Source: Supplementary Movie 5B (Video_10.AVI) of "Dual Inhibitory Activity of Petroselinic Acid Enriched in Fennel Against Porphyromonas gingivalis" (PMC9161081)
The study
The authors test a fennel seed extract and petroselinic acid (PA), a fatty acid isolated from it, on the oral bacterium Porphyromonas gingivalis and on its secreted proteases, the gingipains.

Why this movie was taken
It is one of three PA concentrations (500, 1,000 and 2,000 µg/mL) filmed on Ca9-22 cells, a human oral squamous carcinoma epithelial line, starting from confluent monolayers. Supernatant from a P. gingivalis culture, which contains gingipains, was preincubated with PA (here 1,000 µg/mL) and put on the cells. In the described assay, preincubation was 10 min at 37°C, in buffered salt solution with 10% DMSO final. Single-panel bright-field time-lapse, grey scale, no fluorescent marker; one image per min for 30 min. The printed clock, read as hours:minutes, runs from 00:00 to 00:30. No scale bar is given.

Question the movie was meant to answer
What happens to the shape and attachment of the epithelial cells over 30 min in supernatant preincubated with this concentration of PA?

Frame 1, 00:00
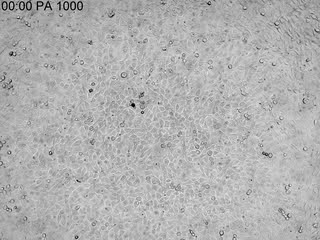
The Ca9-22 cells form a confluent epithelial sheet, each cell flattened because integrins hold it to the matrix on the dish while cadherin junctions and desmosomes hold it to its neighbours, all pulled against a contractile actin cytoskeleton. Gingipains, the Arg- and Lys-specific cysteine proteases that *P. gingivalis* secretes, are known from other work to cleave cadherins, integrins and matrix proteins, much as trypsin does. When those anchors are cut, cortical tension should win: cells would retract, open gaps, round up and finally come loose, within minutes if protease activity is high. PA was mixed with the supernatant beforehand, so the sheet serves as a living readout of how much proteolysis remains. PA is a fatty acid in 10% DMSO, however, and could also act on the cell membranes directly.

At the start, the sheet is intact. Polygonal to slightly elongated cells abut along thin, bright borders with no clear gaps, and their low contrast in bright field fits thin, well-spread cells. The scattered round, refractile bodies are probably loosely attached, dividing or dead cells, with some debris; already present at the first time point, they cannot be counted as later detachment. Whether the gingipains are inhibited cannot yet be judged.

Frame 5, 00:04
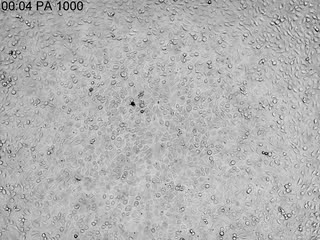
The epithelial cells are losing their spread shape: within four minutes many have retracted into small round or spindle-shaped bodies that refract light more strongly as they thicken. The sheet keeps nearly its starting texture through the first minute. Scattered cells bead up by about 00:02, and many more do so from 00:03 to 00:04. Retraction is clearest toward the periphery, while much of the centre still shows flattened cells, though their borders are fading. Pre-existing clumps stay put and look much the same, so a focus shift alone is unlikely to explain this.

The short lag and then widespread rounding fit progressive cutting of cadherin and integrin anchors until actomyosin tension pulls each cell inward. Residual gingipain activity is therefore a plausible cause, but PA or DMSO acting on membranes or cytoskeleton could look similar, and this movie alone cannot separate them. The cells are rounding in place; I see no clear sign of cells lifting off or drifting away yet.

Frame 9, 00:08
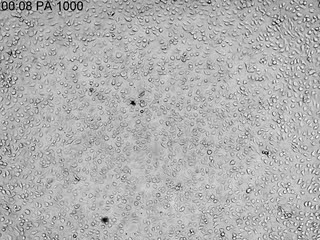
The epithelium has now largely come apart into single cells, and retraction that showed first near the edges of the field is visible in the centre too. Between 00:05 and 00:07 the remaining flattened cells progressively contract into small, round or short-spindle bodies, and by 00:08 most stand separately where borders used to abut. Some cells, including an elongated group left of the centre, still hold a stretched shape, probably because their remaining adhesions resist cortical tension. The edge-first order is probably mostly optical, because the vehicle-control cells, in supernatant without PA, gain contrast in the same order; it should not be read as a front of retraction crossing the sheet.

Many cells can be followed in nearly the same place, so spreading and cell-cell contact are being lost before attachment; residual integrin contacts or retraction fibres probably still tether them. I see no widespread detachment.

PA at this dose has therefore not preserved the monolayer. Continued, uneven rounding fits residual gingipain cutting. Cells remain refractile rather than fading to ghosts, which argues weakly against wholesale lysis by PA, but a subtler PA or DMSO effect remains possible.

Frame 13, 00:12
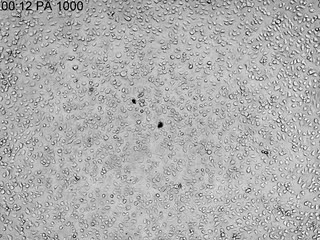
The dispersed cells are now finishing their rounding in place. The fastest collapse is over near the edges of the field, while the central cells catch up: they gain most of their contrast between 00:08 and 00:12, as cortical tension draws short spindles into rounder, thicker, more refractile bodies. Toward the upper right some cells keep a slightly elongated, shared orientation, possibly on surviving adhesions.

Attachment looks largely intact. A dark, free-floating clump glides past with the fluid while the cells beneath it hold position, which fits residual tethering, although flow at the dish surface may be weaker. The stretched group left of centre also keeps its place. The whole image changes texture at once between 00:11 and 00:12, probably from compression, so small differences at that step do not show cells letting go.

The contrast with supernatant lacking PA is strong. In the vehicle-control movies the cells have by now pulled into chains and islands with bare dish between them, whereas here they stay dispersed where they rounded. PA therefore seems to limit the later loss of attachment more than the rounding itself. I see no re-spreading. Cutting of matrix and integrins by residual gingipains remains plausible, but a direct PA or DMSO effect is not excluded.

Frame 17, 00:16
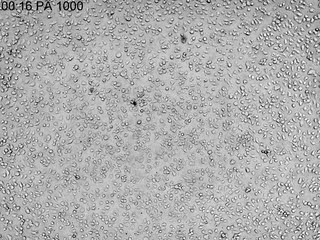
The Ca9-22 cells have reached a near-plateau: they are rounded and separated, yet most remain held to the dish. From 00:12 to 00:16 many cells around the centre can be followed in place while a free, dark clump drifts past them, so rounding has not been followed by mass release. Their outlines become only slightly more compact, and some cells toward the right edge remain elongated. A fine strand still seems to link two rounded cells near the centre, possibly a retraction fibre, though it is at the limit of resolution. A few small groups change outline or shift, which fits locally weak anchorage.

Probably little spread area is left to retract, and residual matrix contacts resist the gentle flow. The slowdown therefore does not show that proteolysis has stopped. Without re-spreading, the cells give no sign of recovery, and residual gingipain cutting and a PA or DMSO effect remain unseparated.

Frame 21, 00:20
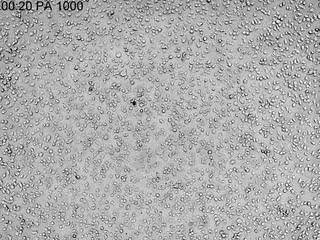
The Ca9-22 cells stay on their plateau: rounded, separated and mostly still held to the dish. From 00:16 to 00:20 most can be matched one to one, and even loosely grouped neighbours keep their arrangement, so the remaining anchors resist the gentle flow that carries the free dark clump to the edge of the field by 00:17 and out of view by 00:18. Some short spindles look slightly more compact, but this is close to the frame-to-frame variation in contrast. A few isolated, dark-rimmed round bodies are no longer where they were, which probably reflects loose cells moving away rather than a new wave of release.

Most tension-driven shortening is therefore probably spent, leaving cells on small residual integrin contacts or retraction fibres too fine to resolve here. The persistent attachment could mean that proteolysis has slowed, or that these last contacts are less accessible to gingipains; the movie cannot distinguish these. The cells neither re-spread nor fade into ghosts, so there is no sign of recovery or widespread lysis.

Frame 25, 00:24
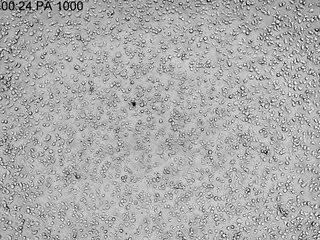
The Ca9-22 cells remain rounded, separated and mostly held to the dish, with local jostling that is no greater than in the previous minutes. From 00:20 to 00:24 many cells keep their positions, including a row of neighbours above the centre and an isolated ring-like cell below it. Around the centre some loosely packed cells shift slightly relative to these fixed neighbours, and a clump near the lower right becomes narrower. Part of the fading at 00:24 comes from a refresh of the whole image, so it does not report lost cells.

The small displacements suggest that a minority of cells have anchors weak enough to be nudged by fluid, probably because cells differ in how many integrin-matrix contacts they retain. Since the amount of movement is about the same as from 00:16 to 00:20, the cells give no evidence that these contacts are being worn down further, although slow residual gingipain cutting cannot be excluded and a PA or DMSO contribution remains possible. I see no wave of detachment and no re-spreading.

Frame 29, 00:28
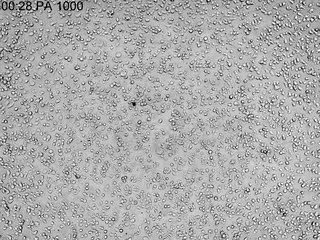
The Ca9-22 cells stay rounded and separated, and they now hold their places more steadily than before. From 00:24 to 00:28 nearly nine-tenths of small neighbourhoods still match in place, against about six-tenths over each of the two previous four-minute intervals. The ring-like cell below the centre, the small cell beside it and the dark pair to its right all keep their positions. A minority of weakly outlined neighbours around the centre still shift, and the clump near the lower right loses part of its elongated outline.

Waning movement argues against anchors failing progressively. The cells probably rest on few remaining integrin-matrix contacts, but enough to resist the gentle flow; proteolysis may have slowed, or these last contacts may be hard for gingipains to reach. In supernatant without PA, the vehicle-control cells over the same minutes keep moving as islands on bare dish, so real loss of hold looks quite different. A PA or DMSO contribution remains possible. Over 28 min, cell spreading and cohesion have been lost much more completely than attachment. I see neither re-spreading nor sheet-wide release.

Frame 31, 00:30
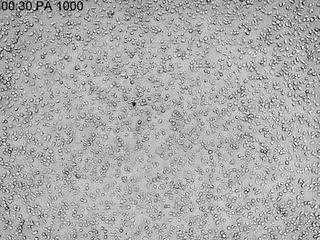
The Ca9-22 cells end the 30 min rounded and separated, with most still anchored. From 00:28 to 00:30 the row of neighbours above the centre, the ring-like cell below it and most cells between them keep their places and shapes, so little further retraction is visible. A dark-rimmed round body right of the centre grows paler, but a faint rim remains at the same spot and its darkness had varied before, so this is not evidence of a cell leaving. A diffuse shadow near the centre also clears while the cells there remain, probably out-of-focus material passing over them. Small shifts do add up: few neighbourhoods match exactly between 00:16 and 00:30, so the cells' hold is not rigid.

At this PA dose, then, spreading and cell-cell cohesion fail within about 8 min, while attachment largely survives. In the vehicle-control movies the cells end as compact islands separated by bare dish, so holding position here is a real difference rather than simply what rounded cells do. Incomplete gingipain inhibition would explain this if the last integrin-matrix contacts resist longer than the rest, but the effects of PA or DMSO alone need their own controls. The absence of re-spreading does not establish whether the cells are viable.

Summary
Ca9-22 cells stay flat because integrin-matrix anchors and cadherin junctions balance actomyosin tension. In gingival keratinocytes, gingipains cleave mainly adhesion proteins, and the cells round and detach (PMC7198712), so the sheet reports remaining proteolysis, although PA or DMSO could also affect the cells. At 00:00 the cells form a confluent sheet with thin shared borders. Scattered cells bead up by 00:02, many contract at 00:03–00:04, and by 00:08 most are separate, round or short-spindle bodies. Rounding is nearly complete by 00:12–00:16, probably because little spread area is left to retract.

From 00:16 to 00:30 the field stays full of rounded cells that hold their places increasingly well, with small local shifts and a few loose bodies leaving. A dark clump near the centre stays put throughout, so stage drift does not explain these shifts. The cells neither re-spread nor fade widely into ghosts. The likeliest account is partial cutting by residual gingipains, enough to end spreading but not to free most cells.

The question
The cells lose their spread shape and contact with neighbours within about 8 min and remain rounded to 00:30, so PA at 1,000 µg/mL did not preserve the monolayer. Most cells nevertheless keep their places. Both vehicle-control movies show what release looks like: cells round, then from about 00:08–00:12 pull together into moving chains and islands, baring the dish. That does not happen here. Half of the gain in image contrast, a rough index of rounding, comes at about 8 min here against 5–6 min in the controls. PA therefore probably slows rounding slightly and clearly limits the later detachment and aggregation. These are single fields, and without cells in PA or DMSO alone a direct effect on the cells, including part of the rounding, cannot be excluded. A wash would test how firmly the cells are held.

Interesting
1. The rounded cells stay dispersed, with no measurable rise in clustering from 00:08 to 00:30, while control cells gather strongly. PA may spare the last integrin contacts, or it may stop surviving junctions from drawing neighbours together. The difference is clear, its cause uncertain. A gentle wash, with paxillin and E-cadherin staining, would test this.

2. Rounding is not abolished at any PA dose: cells at 500 and 2,000 µg/mL also round. Some gingipain may escape inhibition, or PA or DMSO may itself make cells contract. The final contrast falls as the dose rises, from less thickening or from a cloudy PA suspension. PA without supernatant, and supernatant with a specific gingipain inhibitor, would separate these.

3. Toward the upper right, cells keep a shared orientation and slightly longer shapes after others round (00:08–00:16). Aligned cells may have stronger focal adhesions or lower contractility. The alignment is measurable, but the extra length is small and oblique light at the edge may exaggerate it. Paxillin and actin imaging, with and without the myosin inhibitor blebbistatin, would test this.

